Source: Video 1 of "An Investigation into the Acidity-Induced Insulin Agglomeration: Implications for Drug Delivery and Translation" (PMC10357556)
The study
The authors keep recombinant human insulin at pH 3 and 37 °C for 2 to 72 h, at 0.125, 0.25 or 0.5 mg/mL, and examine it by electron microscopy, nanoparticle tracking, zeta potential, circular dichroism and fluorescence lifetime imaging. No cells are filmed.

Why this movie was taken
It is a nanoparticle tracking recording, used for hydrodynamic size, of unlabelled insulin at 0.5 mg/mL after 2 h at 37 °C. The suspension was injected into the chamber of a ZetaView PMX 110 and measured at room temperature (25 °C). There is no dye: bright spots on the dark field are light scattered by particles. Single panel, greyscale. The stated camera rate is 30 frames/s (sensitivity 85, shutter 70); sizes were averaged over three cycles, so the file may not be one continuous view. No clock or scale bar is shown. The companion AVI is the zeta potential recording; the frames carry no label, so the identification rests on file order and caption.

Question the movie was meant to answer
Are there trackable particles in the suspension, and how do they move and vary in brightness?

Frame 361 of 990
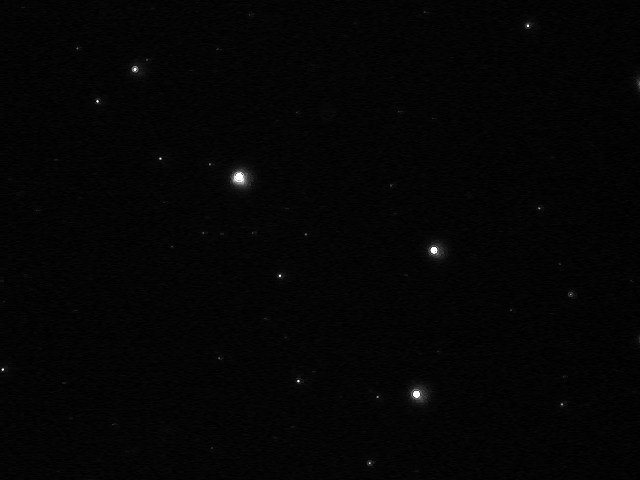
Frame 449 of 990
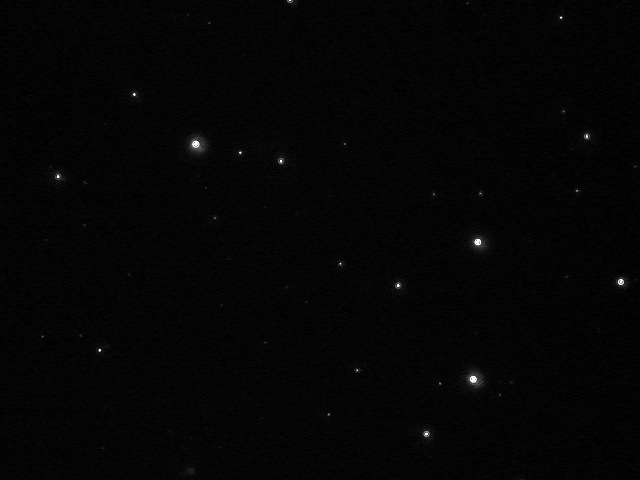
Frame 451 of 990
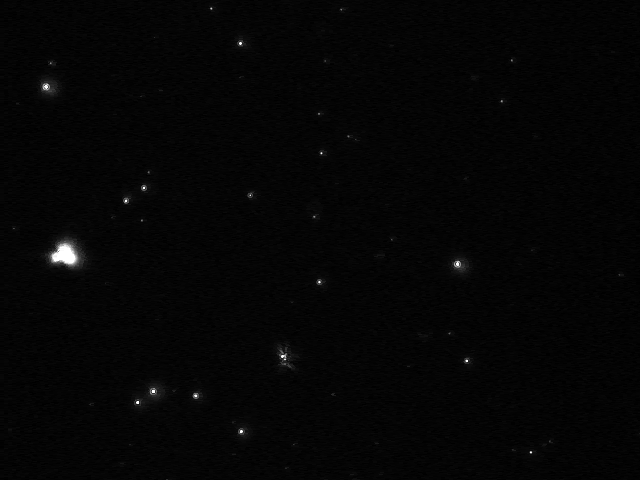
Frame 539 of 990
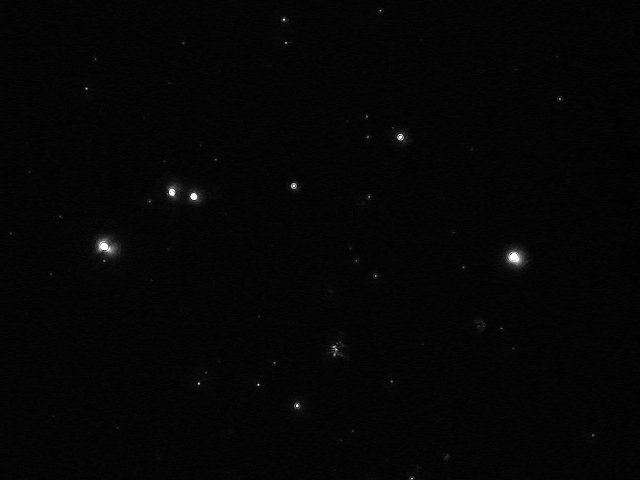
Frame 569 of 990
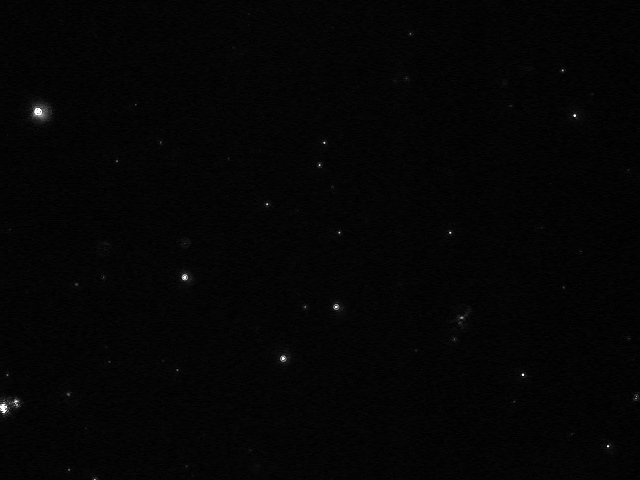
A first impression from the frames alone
Drift speed depends on height within the field: upper particles move more slowly than lower ones. Seen, read by eye from contact-sheet positions: over frames 361-449, four persistent scatterers from top to bottom advance by about 21, 24, 26 and 33 thumbnail pixels. Over frames 730-808, two upper particles advance about 10 and two lower ones about 21-22. The seventh volume shows about 19 (upper) and 29 (lower). The notes treated unequal drift as random depth differences plus Brownian motion, but it looks ordered in space. Inference: the view may be tilted to the flow profile, so top and bottom sample different depths, or a wall or convection roll may lie nearby. A single global drift correction would leave residual shear in the displacements and could bias diffusion coefficients and sizes. Only a few bright particles were read, and each volume contains unrecorded gaps.

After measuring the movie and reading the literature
Lower particles drift faster: uneven chamber flow
In this particle-sizing film the liquid creeps sideways faster near the bottom of the picture than near the top, probably because the camera sees one side of a slow flow through the measuring channel, and this changes the particle size worked out from the film by only a few percent.

No bead, still-fluid or settled-chamber control exists for these files, so what follows establishes a pattern of flow, not its cause.

The insulin particles wander by Brownian motion while the whole field creeps to the right. The first reader noticed that lower particles creep faster than upper ones. That is real on average: 29 of 33 clips and 9 of 11 volumes have this sign, although only 6 of 11 volumes exceed two standard errors alone. Pooled, horizontal speed rises by 0.58 +/- 0.08 px per 30 frames for every 100 px down the picture; none of 2,000 shuffles of height reached this. The same tracker gave 0.05 +/- 0.04 on 130 synthetic clips without a gradient, and recovered an injected one; a smaller first control had given 0.18 +/- 0.09. The zeta potential movie, made two hours later on the same instrument, repeats it: 0.54 +/- 0.10, 17 of 20 clips. Of the reader's details, the sixth volume is not weak, and the seventh is not significant from long-lived particles alone.

The likeliest cause is a slow flow along the channel, seen off-centre. The file holds 11 positions of three clips, as the report sheet says. Mean drift rises from 3.4 to 11.4 px and falls to 3.8 over those positions, nearly a parabola, and changes mainly at position steps. A tilted view would reverse the gradient past the fastest position; it stays 0.63 before and 0.64 after. The gradient grows with drift speed (Spearman 0.73 over 11 volumes), though a constant gradient is not firmly excluded. Magnification error is excluded by uniform Brownian steps.

Several measurements do not fit the simplest version. Volume 2 drifts but shows no gradient; curvature with height is not established; vertical drift also changes with height in the main movie; and in the zeta movie the vertical drift begins larger than the horizontal one. Some convection is therefore plausible, and I put the channel-profile explanation at about 60%.

The worry about particle size is right in principle and minor here. Global subtraction leaves 0.3% extra horizontal variance over two frames and 3.7% over 28. Diameters are 122 nm with global and 126 nm with local correction, near the sheet's 113 nm median and 128 nm mean, which also supports the scale and the file's identity.

The passages read and the figures and sheets of this experiment do not mention drift. The nearest opened paper treats out-of-plane convection in nanoparticle tracking. This is a small, ordinary fluid effect of low biological interest.

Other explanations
1. Convection roll or other secondary flow, alone or added to channel flow, about 30%: for it, the vertical drift in both movies, the dvy/dy term and the zeta movie's higher relative gradient. Against, the parabola over positions and the gradient scaling with horizontal speed. A constant gradient is disfavoured, not excluded. A nearby wall is part of the channel-profile explanation and cannot be separated.
2. View tilted to the scanned depth axis (the reader's first idea), about 4%: should reverse sign past the drift maximum; does not (0.63 vs 0.64). Tilt term -0.03 +/- 0.05, AIC 9872 against null 9870. The zeta halves, probably the two stationary layers (inferred), also share one sign.
3. Optical keystone, <2%: predicts horizontal Brownian steps growing 7.6% per 100 px; measured -1.3% (CI -3.4 to +0.8).
4. Camera rotation, edge selection, linking bias, about 2%: dvy/dx near 0; margins leave 0.57 and 0.76; null control 0.05 +/- 0.04 in 130 clips, although a first 33-clip control gave 0.18 +/- 0.09.
5. Brownian or random-depth scatter, <1%: shuffles in both movies.
6. Brightness sorting by height, about 1%: correlation 0.06; terciles 0.65, 0.34, 0.64.

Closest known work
Nearest opened: PMC8478152 (passages), laser-induced convection in NTA. Same: unwanted flow in an NTA cell affects sizes; drift is bulk in-plane movement subtracted by the tracking. Differs: custom microscope, mainly out-of-plane flow, effect through residence time; no in-plane gradient in the passages read. Left as new: the measured in-plane gradient in two ZetaView files and its small effect on size.
PMC11080698 (passages opened): ZetaView with 11 positions as routine, drift compensation on another device; no flow profile in those passages.
PMC5036154 (not opened): tracking under deliberate flow; different method.
Established knowledge: duct flow varies over both cross-section axes, and electrokinetic cells use stationary layers for that reason. Title/abstract searches found no exact match; manufacturer documents were not reachable.

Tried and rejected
Tilt sign flip: absent. Keystone: absent. Rotation and brightness sorting: no. Edge selection: does not explain the vx or vy gradients. Gradient following time order: no. Shared within-clip jitter (slow first step, one fast step near frames 15-17): probably mechanical or timing, and the shear is spread over the steps rather than confined to it. First synthetic control failed on a coding error, rerun small and large. Large size bias: rejected. Reader's 'weak in the sixth volume': rejected. Corrected from my first draft: the fourth volume, not the sixth, has the largest gradient.

